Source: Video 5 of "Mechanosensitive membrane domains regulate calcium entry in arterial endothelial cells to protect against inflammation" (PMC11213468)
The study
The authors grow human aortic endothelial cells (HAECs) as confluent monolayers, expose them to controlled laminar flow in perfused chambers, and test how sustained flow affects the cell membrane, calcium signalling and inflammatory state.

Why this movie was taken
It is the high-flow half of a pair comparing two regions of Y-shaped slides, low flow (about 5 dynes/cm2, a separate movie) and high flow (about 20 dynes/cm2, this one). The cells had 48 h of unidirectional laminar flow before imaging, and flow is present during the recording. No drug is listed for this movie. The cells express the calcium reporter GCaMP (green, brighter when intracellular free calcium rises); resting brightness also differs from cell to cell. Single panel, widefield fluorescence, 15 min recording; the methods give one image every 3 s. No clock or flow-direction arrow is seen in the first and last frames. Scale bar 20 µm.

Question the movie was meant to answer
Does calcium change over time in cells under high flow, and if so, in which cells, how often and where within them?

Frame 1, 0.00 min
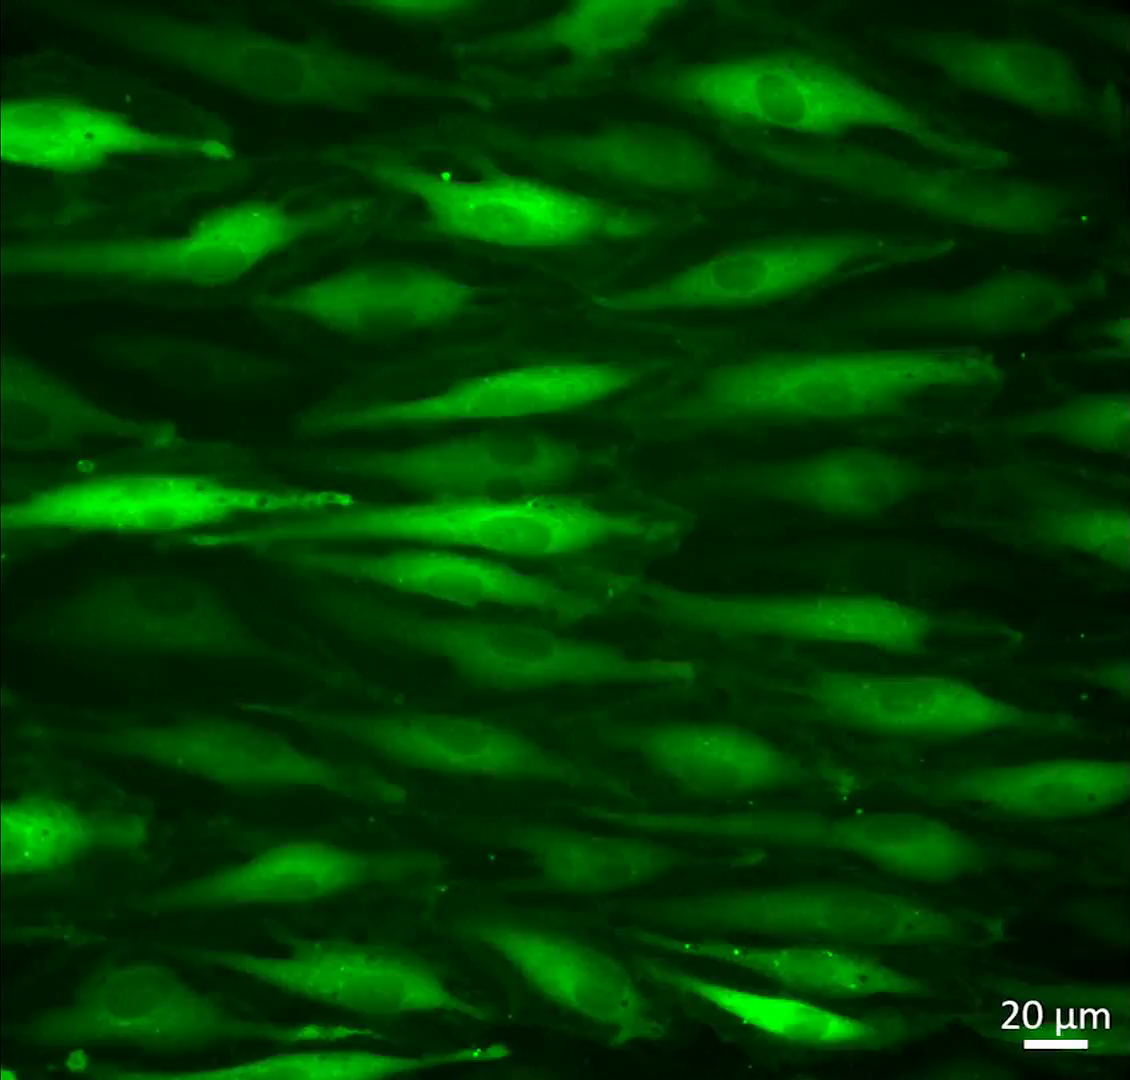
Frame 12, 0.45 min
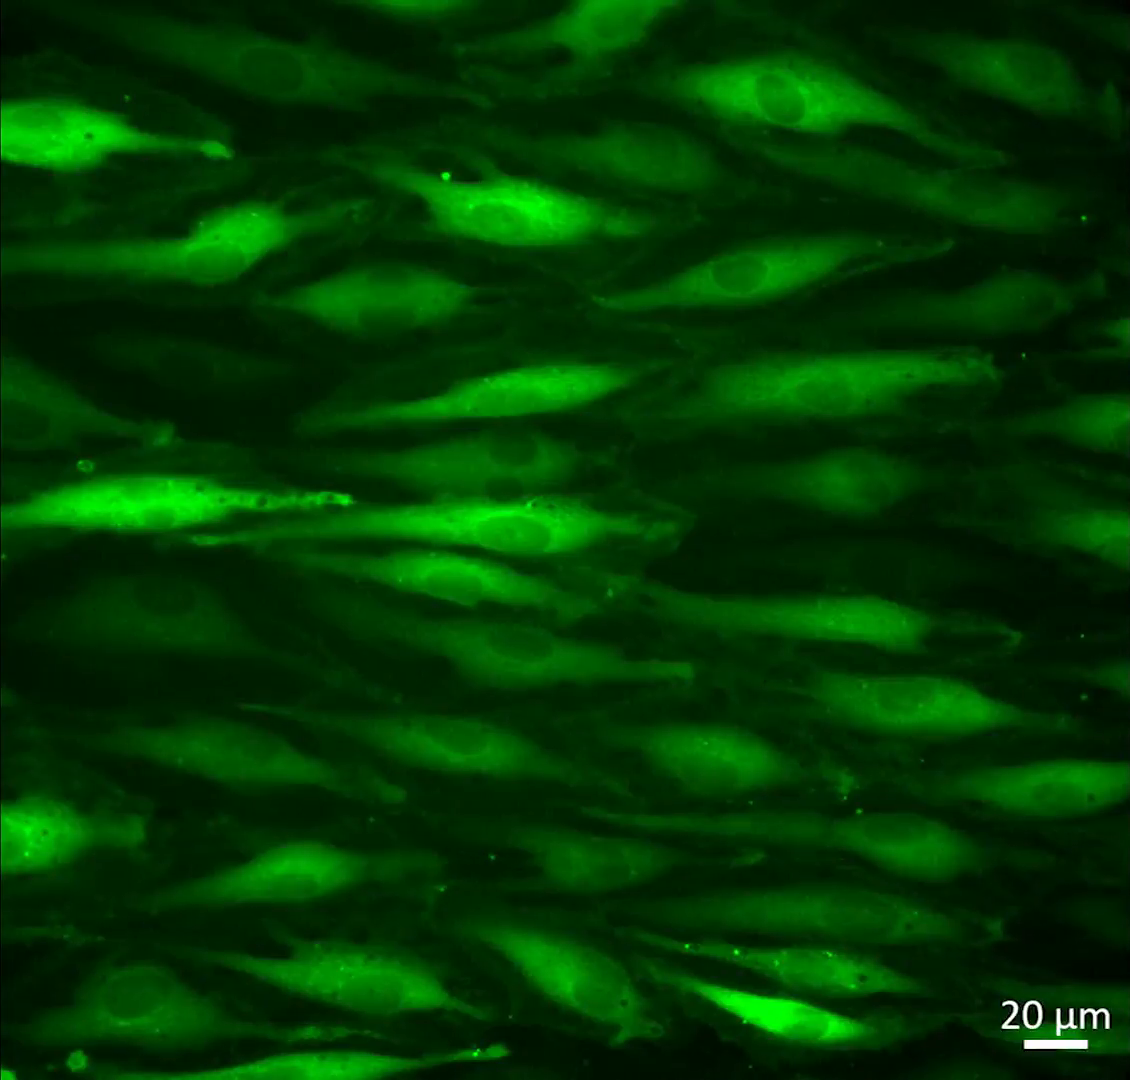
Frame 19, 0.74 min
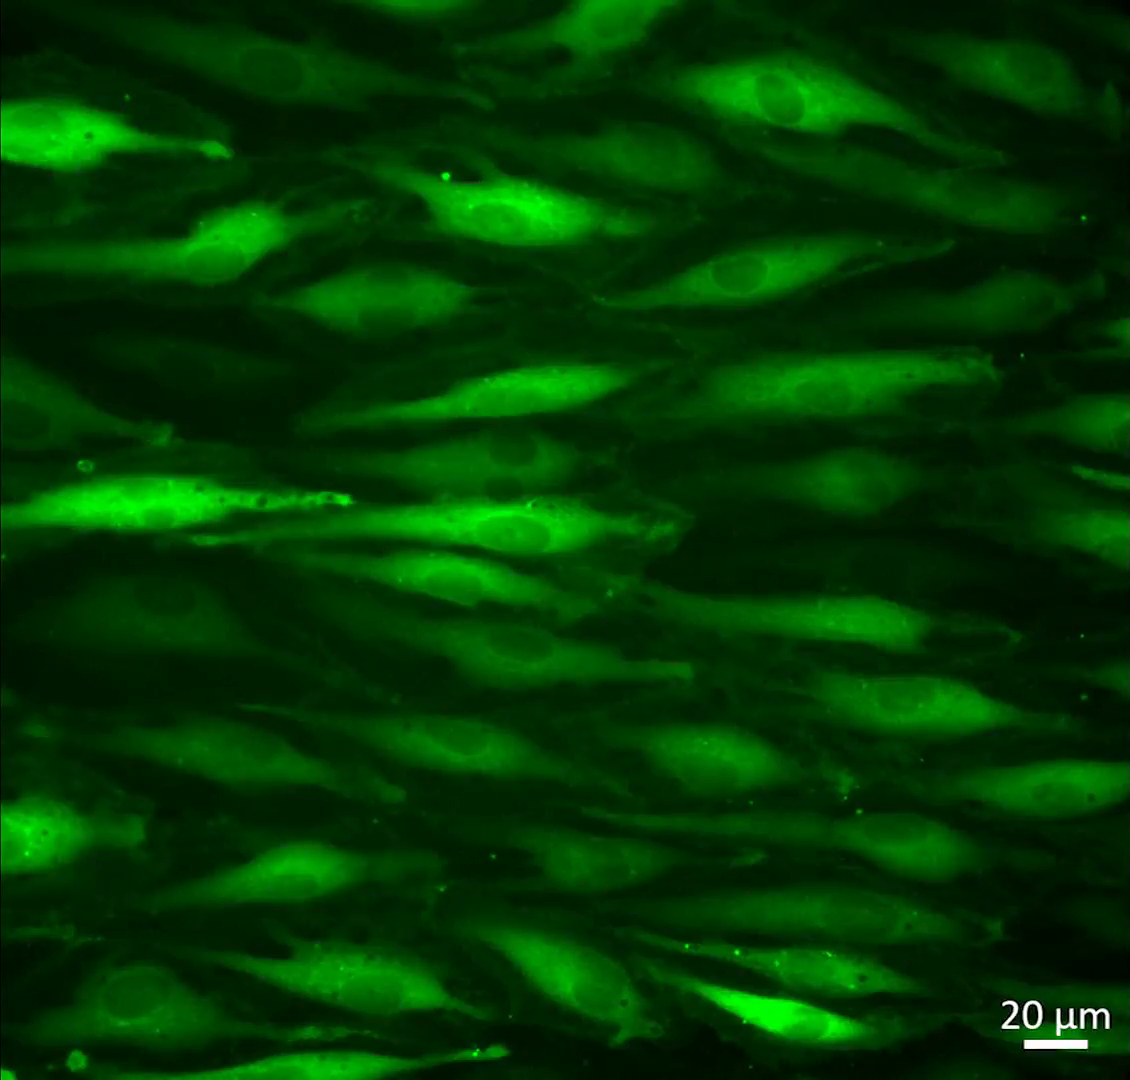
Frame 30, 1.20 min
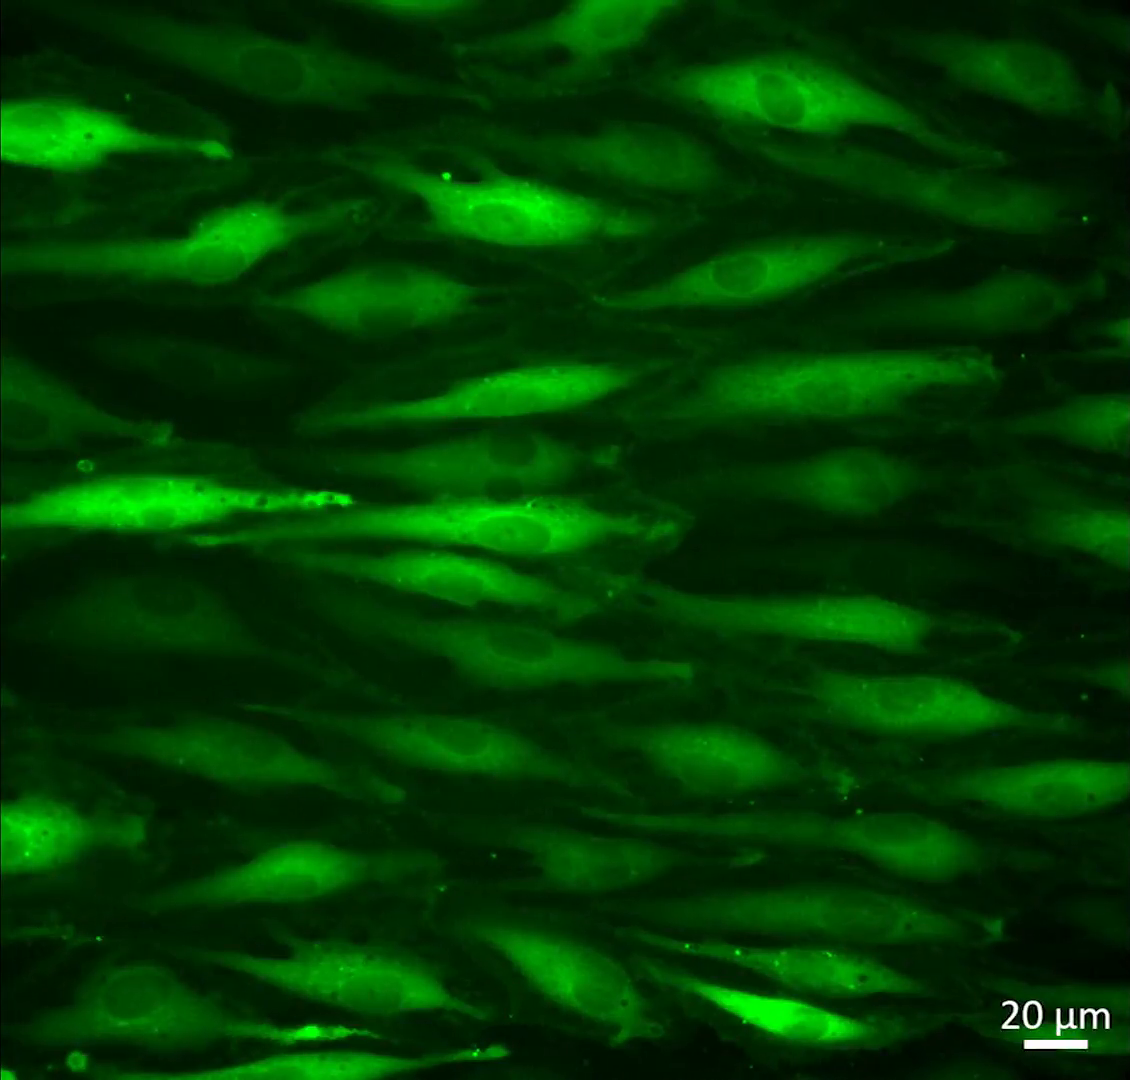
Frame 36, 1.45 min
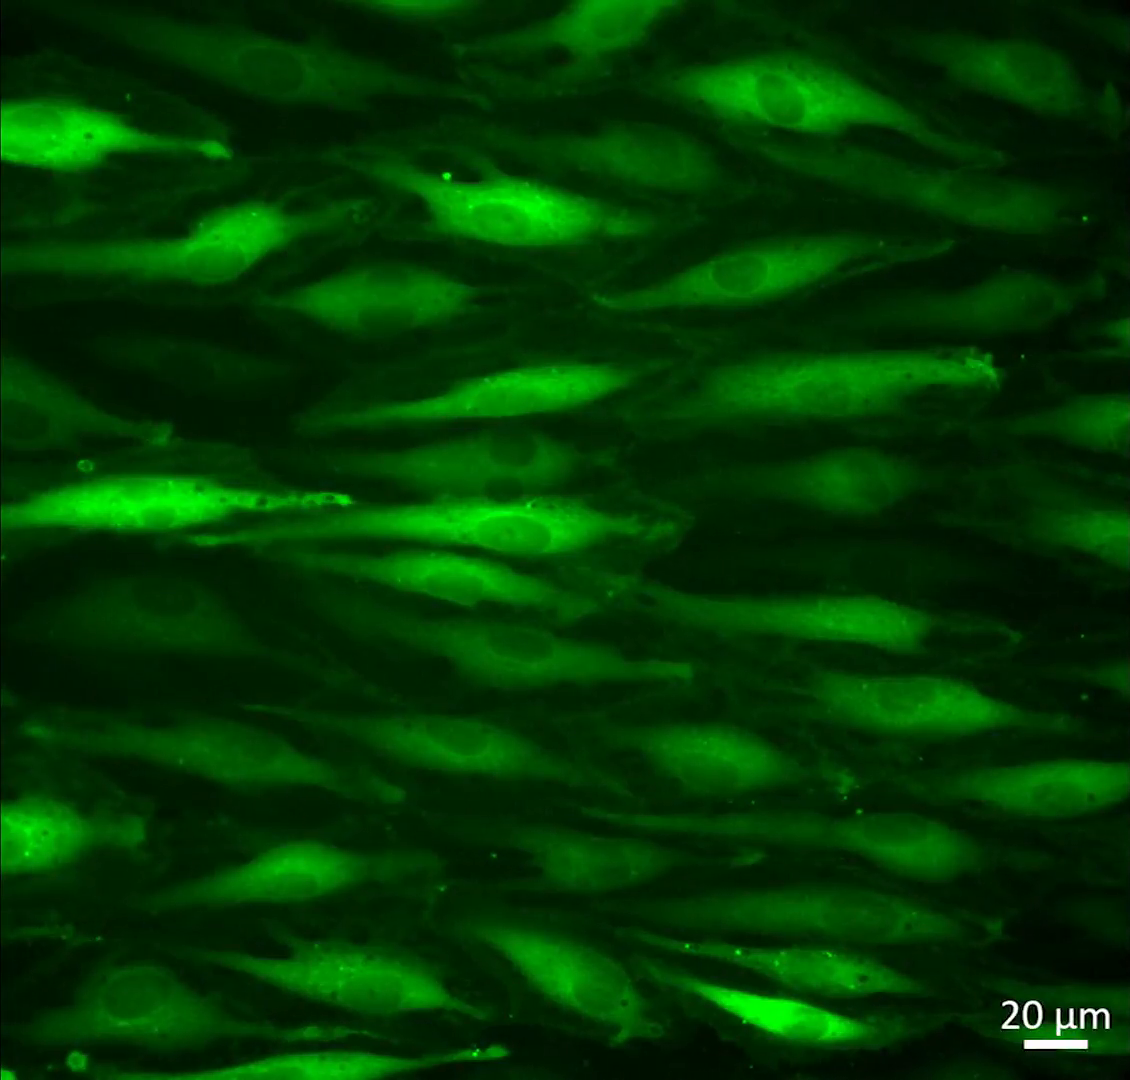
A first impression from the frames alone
After 48 h of high flow, calcium fires as brief pulses confined to cell ends while cell bodies stay at rest. Seen: 74 pulses above 25% at 23 measured ends, usually over the last 15 to 35 µm and mostly in one 15 s picture, while 27 measured bodies rose no more than about 3%. Activity did not decline over 15 min. Inference: each end works as a semi-independent calcium compartment, with entry or release balanced by pumps and buffers before the body is reached. The companion low-flow movie had fewer active sites and one cell that brightened throughout, so flow history may select local over global signals; with one field each this is only a suggestion. Caution: the active ends are thin, so the same channel flux would raise calcium more there (high surface to volume), and local channel enrichment is not required.

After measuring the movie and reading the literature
Flow-aligned vessel cells pulse calcium at their tips
In this field of human aortic endothelial cells under strong steady flow, calcium repeatedly jumped at cell ends (60 pulses at 19 measured ends) while the cell bodies stayed nearly flat; this is the main finding of the paper the movie comes from.

What cannot be tested comes first. The file has only 61 distinct pictures about 15 s apart, no calcium-insensitive dye and no flow arrow. Pulse kinetics, very brief body waves, local volume and clearance by pumps or buffers are therefore untested here.

What is seen: in this field, ends of the aligned cells brighten briefly and repeatedly while bodies stay flat. Sixty pulses above 20% occurred at 19 ends chosen as active (median +37%); the bodies of the same cells changed by a median 0% and at most 1.3% at those moments. In grey levels the ends rose by a median 21.6 and the bodies by at most 1.79. Of 41 body points picked without reference to activity, 39 never rose above 5%; the two exceptions lie at or beside pulsing ends. Motion or focus would also produce dimming, but 102 components brighten and none dims. Most pulses fall to half within 3-12 µm, though some spread wider than the first reader stated. Pulses persist over the 15 min (23/16/21 by thirds).

A point the first reader missed is the side. Seventeen of 19 ends by eye, and 15 of 16 assignable sites by an automatic rule, are right-hand ends, downstream if flow runs left to right as in the paper's drawings. The same rule gives a modest bias in Video 1 (178 v 116) and none in Video 2 (21 v 15, p = 0.41), probably because neighbours confuse it in crowded fields (inference); the paper's hand-drawn segmentation is the better evidence.

All three other high-flow movies I opened show end pulses; low-flow and static movies show few. Video 10's cell stops without flow and resumes, with a fall in brightness as a caveat.

The source paper reports all of this as its main result: Figure 2B,C, Figure 3A (this comparison), Figure 4D, Supplemental Figures 3 and 4. Its drug tests favour TRPV4-dependent entry over store release, and it shows TRPV4 itself is not polarised, agreeing with the first reader's caution. The interpretation is supported in its core; the clearance mechanism is inference. The nearest other paper opened reports rear-biased calcium in migrating endothelial cells.

What remains is one cell that seems to pulse at both ends independently (10 and 8 pulses, none together), which is within chance (31%). I score the finding low: true, but already published with this movie.

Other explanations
1) Motion, focus or compression artefact: under 3%. Against: 102 brightening, 0 dimming components, drift 0.1 px or less. The decisive dye ratio cannot be run. 2) Missed global waves between 15 s pictures: about 5%. Against: bodies at most 3.6% while 60 end pulses were caught; Figure 2B at about 4 s shows flat mid-body. For: other movies contain a few larger body-point rises (Video 1: 22 of 730 above 5%), not inspected one by one. 3) Pure geometry (same flux, thin ends): about 10% as sole cause. Against: 15 right versus 1 left here and a flat trace in static elongated cells (Figure 4D). For: bias is weak or absent by the same rule in Videos 1 and 2. An absolute rise of 21.6 versus 0 grey levels means the body is not merely diluting an equal brightness change. 4) Store release as main source: about 10%; CPA does not stop pulses, EGTA does. 5) Coordinated firing among cells: no excess synchrony (p = 0.12).

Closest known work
PMC11213468 (source; opened in passages and figures): same result and same movie; nothing substantial is left as new. Nearest other paper opened: PMC10463847 (passages): rear-biased calcium with Cx43 and caveolin-1 moving to the rear in migrating mesenteric endothelial cells; same rear bias, but a sustained rise after scratching and not repeated pulses under 48 h flow. It cites Isshiki 2002 (calcium-wave initiation sites and caveolae at the trailing edge; not opened). PMC6692577 and PMC7139994 (abstracts in search results only): local endothelial TRPV4 calcium signals in intact arteries, not flow-polarised ends.

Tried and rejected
Synchrony across sites: variance p = 0.12, busiest picture (5 onsets) p = 0.10. Alternating ends in one cell: not significant. Decline over 15 min: none seen, 23/16/21. Right-end bias as a general rule in my own measurements: holds here (15 v 1) and modestly in Video 1, not in Video 2 (p = 0.41). Side comparison at low flow: 3 v 1 sites, too few. Large bottom-left event as whole-cell rise: rejected, it is a tail. Pulse kinetics from file frames: impossible, 61 pictures.

